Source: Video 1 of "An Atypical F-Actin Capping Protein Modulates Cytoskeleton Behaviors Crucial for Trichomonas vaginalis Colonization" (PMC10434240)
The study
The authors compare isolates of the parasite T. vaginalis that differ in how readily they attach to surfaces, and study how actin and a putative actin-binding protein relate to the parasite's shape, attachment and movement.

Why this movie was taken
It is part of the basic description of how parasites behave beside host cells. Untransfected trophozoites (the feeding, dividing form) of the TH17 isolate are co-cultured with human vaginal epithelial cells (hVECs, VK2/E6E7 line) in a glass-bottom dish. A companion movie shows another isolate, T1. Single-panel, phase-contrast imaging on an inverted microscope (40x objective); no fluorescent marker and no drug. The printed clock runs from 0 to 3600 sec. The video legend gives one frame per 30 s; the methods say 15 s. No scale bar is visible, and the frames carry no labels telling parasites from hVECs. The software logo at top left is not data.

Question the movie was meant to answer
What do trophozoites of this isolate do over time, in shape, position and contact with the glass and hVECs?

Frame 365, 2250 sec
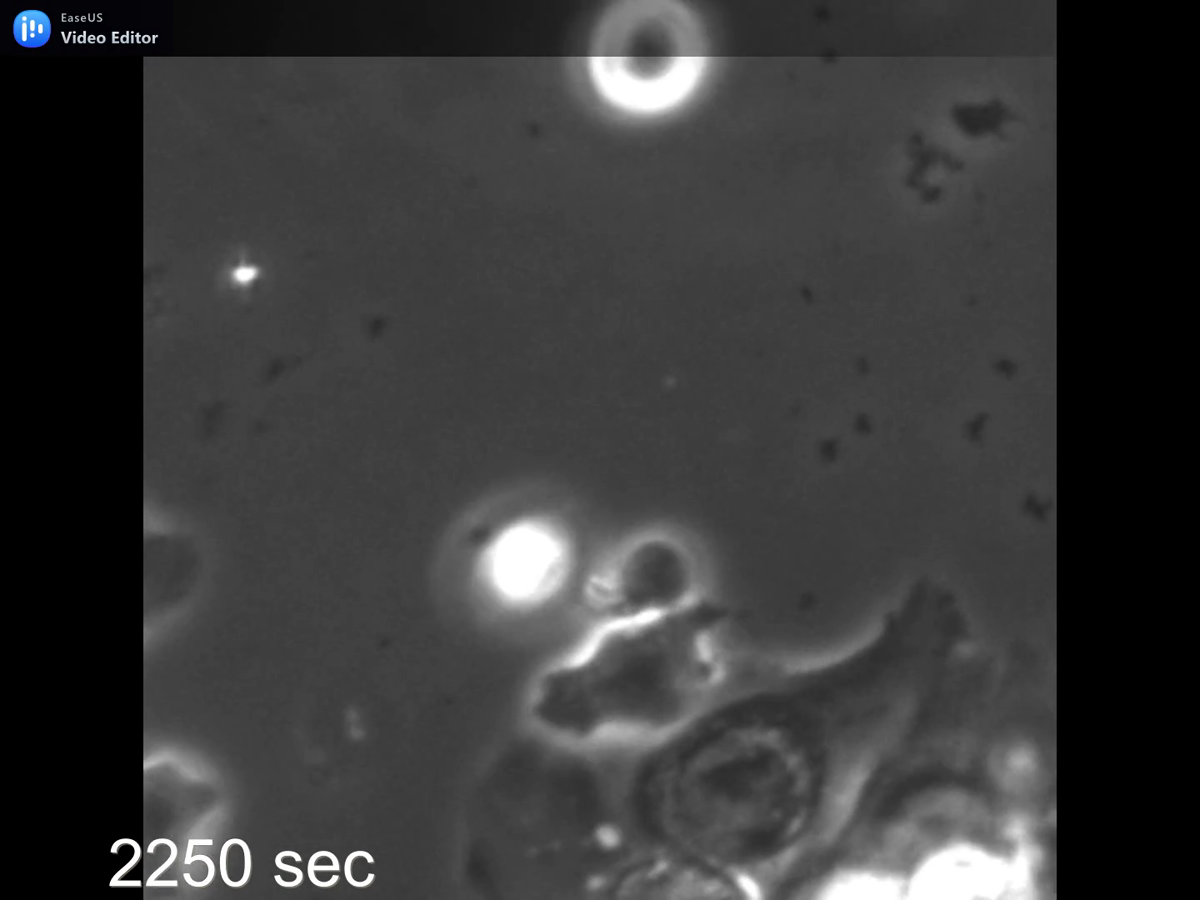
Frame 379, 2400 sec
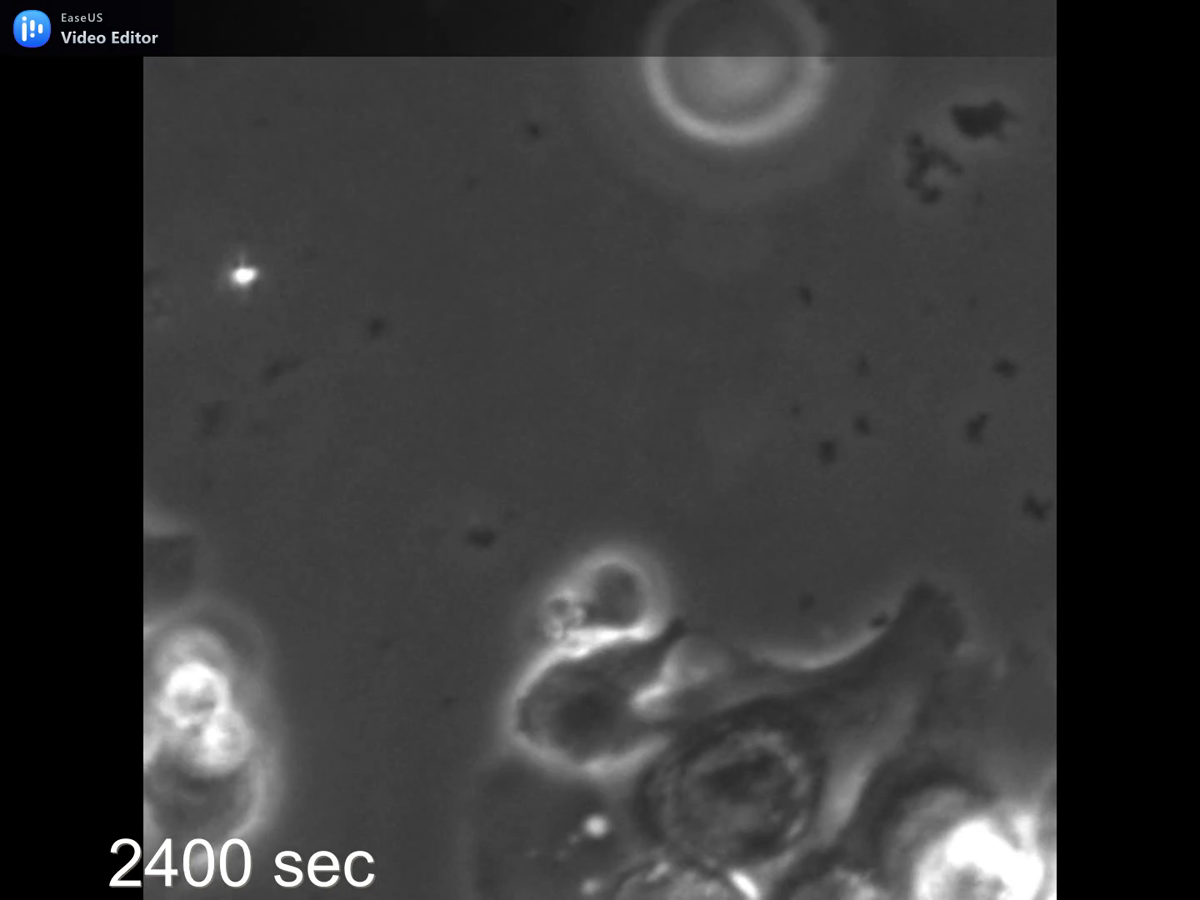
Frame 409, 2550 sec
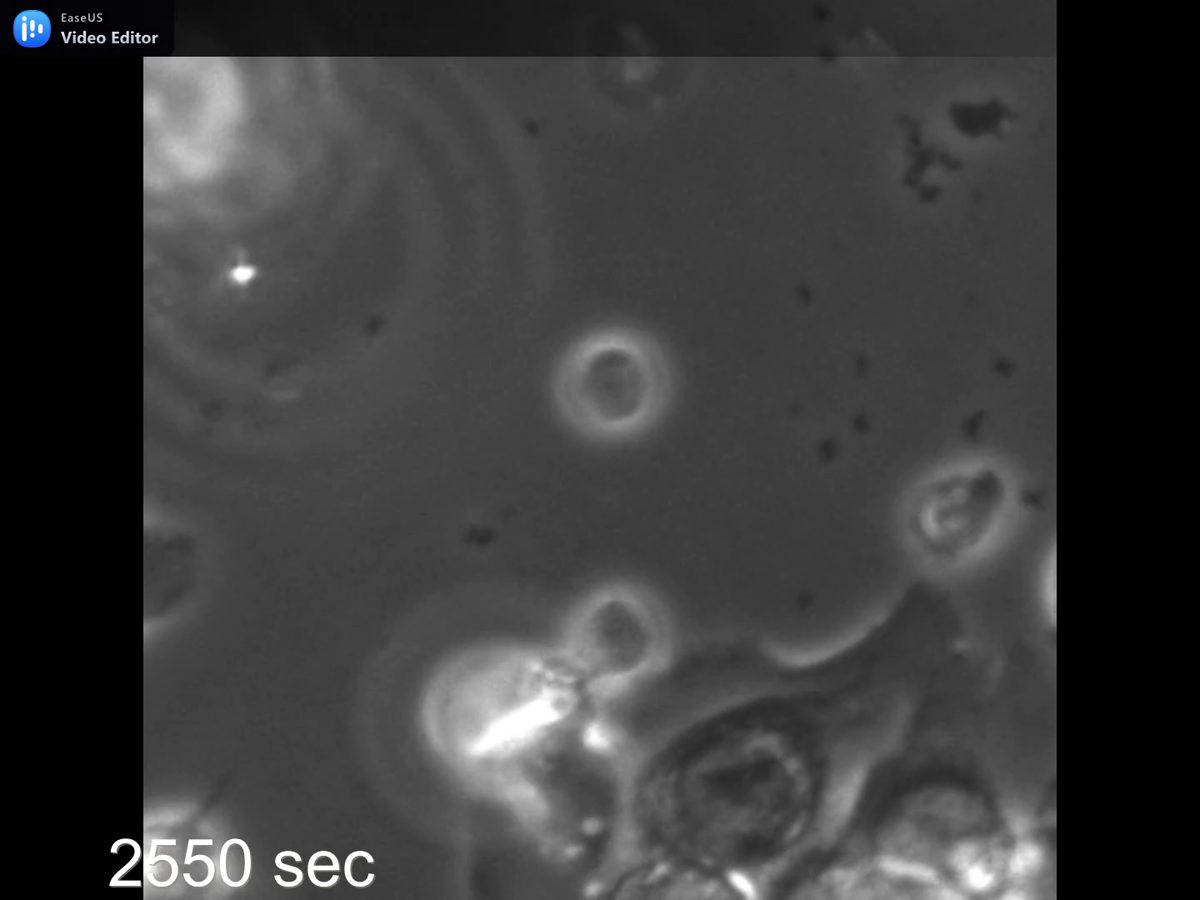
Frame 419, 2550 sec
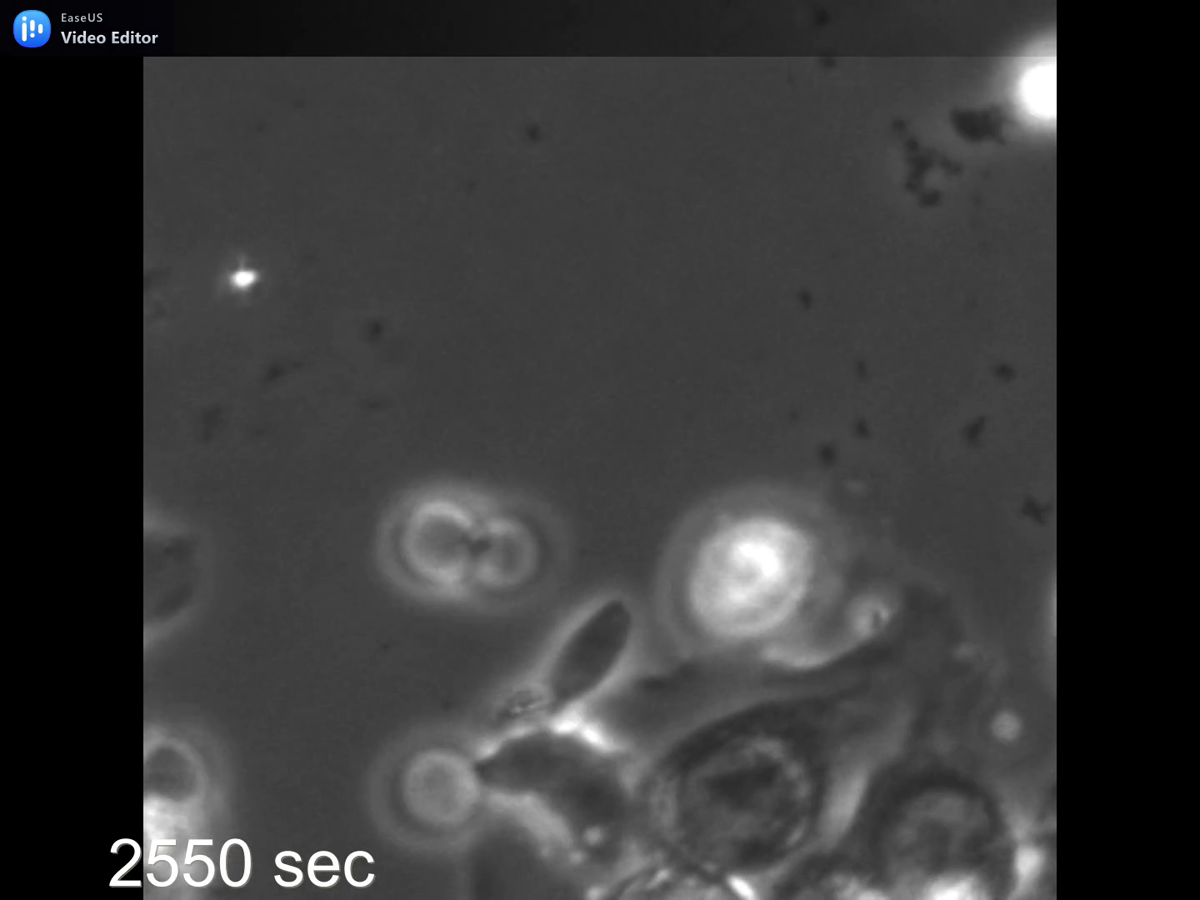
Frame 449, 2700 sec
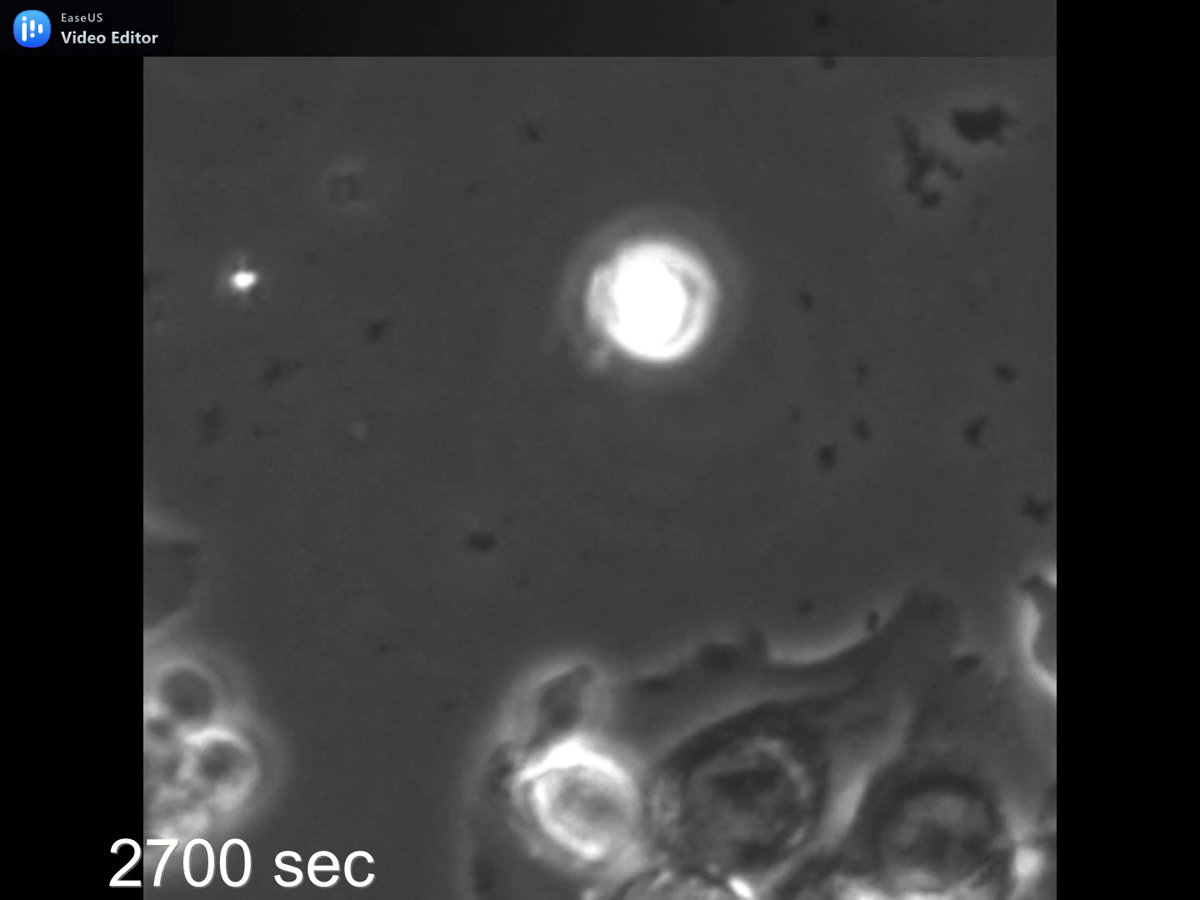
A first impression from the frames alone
Host lamella refills its edge out of order: the stretch uncovered first stays a smooth arc while the stretch uncovered later protrudes. Seen: as the granular cell crawls away, the part of the edge nearest the outer tip is exposed first (about 2100-2250 sec) and forms a smooth concave arc. From about frame 393 a dark, serrated ledge grows from the segment exposed later. The arc stays smooth and concave to 3600 sec, with a sharp corner between the two states. Recovery therefore does not depend only on time since the parasite left. Established knowledge: concave arcs between adhesions often carry contractile actin bundles, which can suppress protrusion. Inference: the parasite may leave two kinds of host edge, one held under tension and one free to protrude. Removal of adhesive matrix under the arc, or debris on the glass there, could also block regrowth.

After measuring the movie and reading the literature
Pushed-back host cell edge recovers in two styles
In one vaginal cell, after one crawling parasite left, a stretch of the cell edge moved slowly back out as a smooth bright curve while the neighbouring stretch moved back out as a thin ragged sheet; the smooth stretch was not blocked, and why the two differ is untested.

What could not be tested comes first. There is one host cell, no actin, myosin or adhesion marker, no inhibitor, and no hVEC-only movie. The edge at the moment of release is hidden by the parasite. Why the two stretches differ is therefore untested.

A TH17 trophozoite crawls onto the ragged lamella of one vaginal epithelial cell, pushes its edge inward, works rightward, and later leaves to the left. The first reader saw that the stretch uncovered first became a smooth concave arc while the stretch uncovered next grew a serrated ledge, and concluded that recovery is out of order.

The two edge states are real. After drift correction, checked against a second fiducial, arc roughness is 0.28-0.71 px in 24 images and ledge roughness 1.46-4.38 px in 15, with a much brighter fringe on the arc. Before contact the arc's own stretch was ragged (1.12-3.47 px in 7 images), so its state changed.

The timing claim is weaker. The arc advances in 4 of 4 columns, at 1.03-1.17 px/min, about 0.07 um/min, and shortens as the ledge corner moves into it. Ledge columns average 0.46-1.93 px/min, two of the four slower than the arc; even their early burst just overlaps the arc's rate. This goes much of the way towards the first reader's own refuting condition. The arc ends about 80 px short mainly because it began about 107 px behind. A sheet is already visible beside the parasite at frames 361-375.

The left flank had been uncovered once before and refilled ragged in 2 of 2 releases. The arc creeps about 25 px over glass the parasite had occupied, so matrix loss or debris did not block it; slowing is not excluded.

The likeliest account is ordinary mechanics: a deeply pushed, concave edge held between pinned points moves slowly and smoothly while the flank crawls. Epithelial edges are known to divide this way. Yet curvature does not separate the states cleanly here. The central arc was only weakly concave, in 18 of 24 images, and ragged edges were locally concave in 7 of 15 ledge images. Depth and duration of displacement are equally confounded. I put the account at about 50%.

The T1 movie shows at least three smooth bright hVEC edge stretches from its first frame, so such edges do not need an amoeboid trophozoite. It contains no push and release, so replication was not testable.

The paper follows the parasite only, and Fig 1C stops at minute 10. The nearest opened work is PMC12527913; what remains new is a single instance in a new setting. Interest is modest.

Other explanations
(1) Deeper or longer displacement alone. The arc was covered once for about 28 min and starts about 107 px back; the flank was covered twice, about 14 and 8 min. For: predicts the larger final gap. Against: does not itself explain smoothness. Cannot be separated from curvature in one cell. About 27%.

(2) Matrix removed or debris under the arc. For: longest occupancy. Against: the arc advances about 25 px over that glass; the flank refilled parasite-covered glass in 2 of 2 releases; the speck at x 805, y 600 lies ahead of the arc. Full blocking is excluded, slowing is not. Matrix staining is needed. About 10%.

(3) The ledge was started by host membrane drawn out by the departing parasite. For: the first sheet touches the parasite's rear at frames 361-379. Against: it continues to advance and ruffle after contact ends. About 10%.

(4) Stage drift, focus or halo artefact. Against: drift verified with a second fiducial; both edge types lie in the same images. Halo does hide the start of both segments. Under 3%.

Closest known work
Nearest: PMC12527913 (passages opened). MDCK edges form lamellipodia at convex parts and actin bundles with purse-string movement at concave parts, also in natural colonies. Same: smooth concave and protruding edges side by side. Differs: multicellular, stained, no parasite. Left as new: only the setting, one edge of one hVEC after one trichomonad.

PMC10482382 (opened): MDCK colonies and a model; actin cables at concave fronts, adhesions and crawling at convex ones. Same kind, different scale and cause.

PMC9696988 (opened): T. vaginalis causes loss of HeLa stress fibres within 3 h and of vinculin adhesions from 6 h. Same: effect on host cytoskeleton. Differs: fixed cells, hours, no local edge recovery.

PMC9810166 (opened; same isolates): passages concern parasite behaviour; no host-edge recovery found; videos not viewed.

PMC2677773 (curvature and lamellipodia in single micropatterned cells, cited) could not be opened.

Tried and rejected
Two early registrations used wrongly placed templates, one on a featureless black border; replaced and checked. Threshold edge finding and the first time-tracking of ledge columns locked onto an inner dark line; ledge rates come only from a check. Automated coverage durations at x 780-860 counted the arc's own fringe as parasite and were replaced by reading the kymographs. Wide-band contours at frames 285 and 599 jumped lines and were excluded. A blocked or static arc: rejected by a check. Curvature as a clean separator of smooth and ragged edges: not supported by a check.

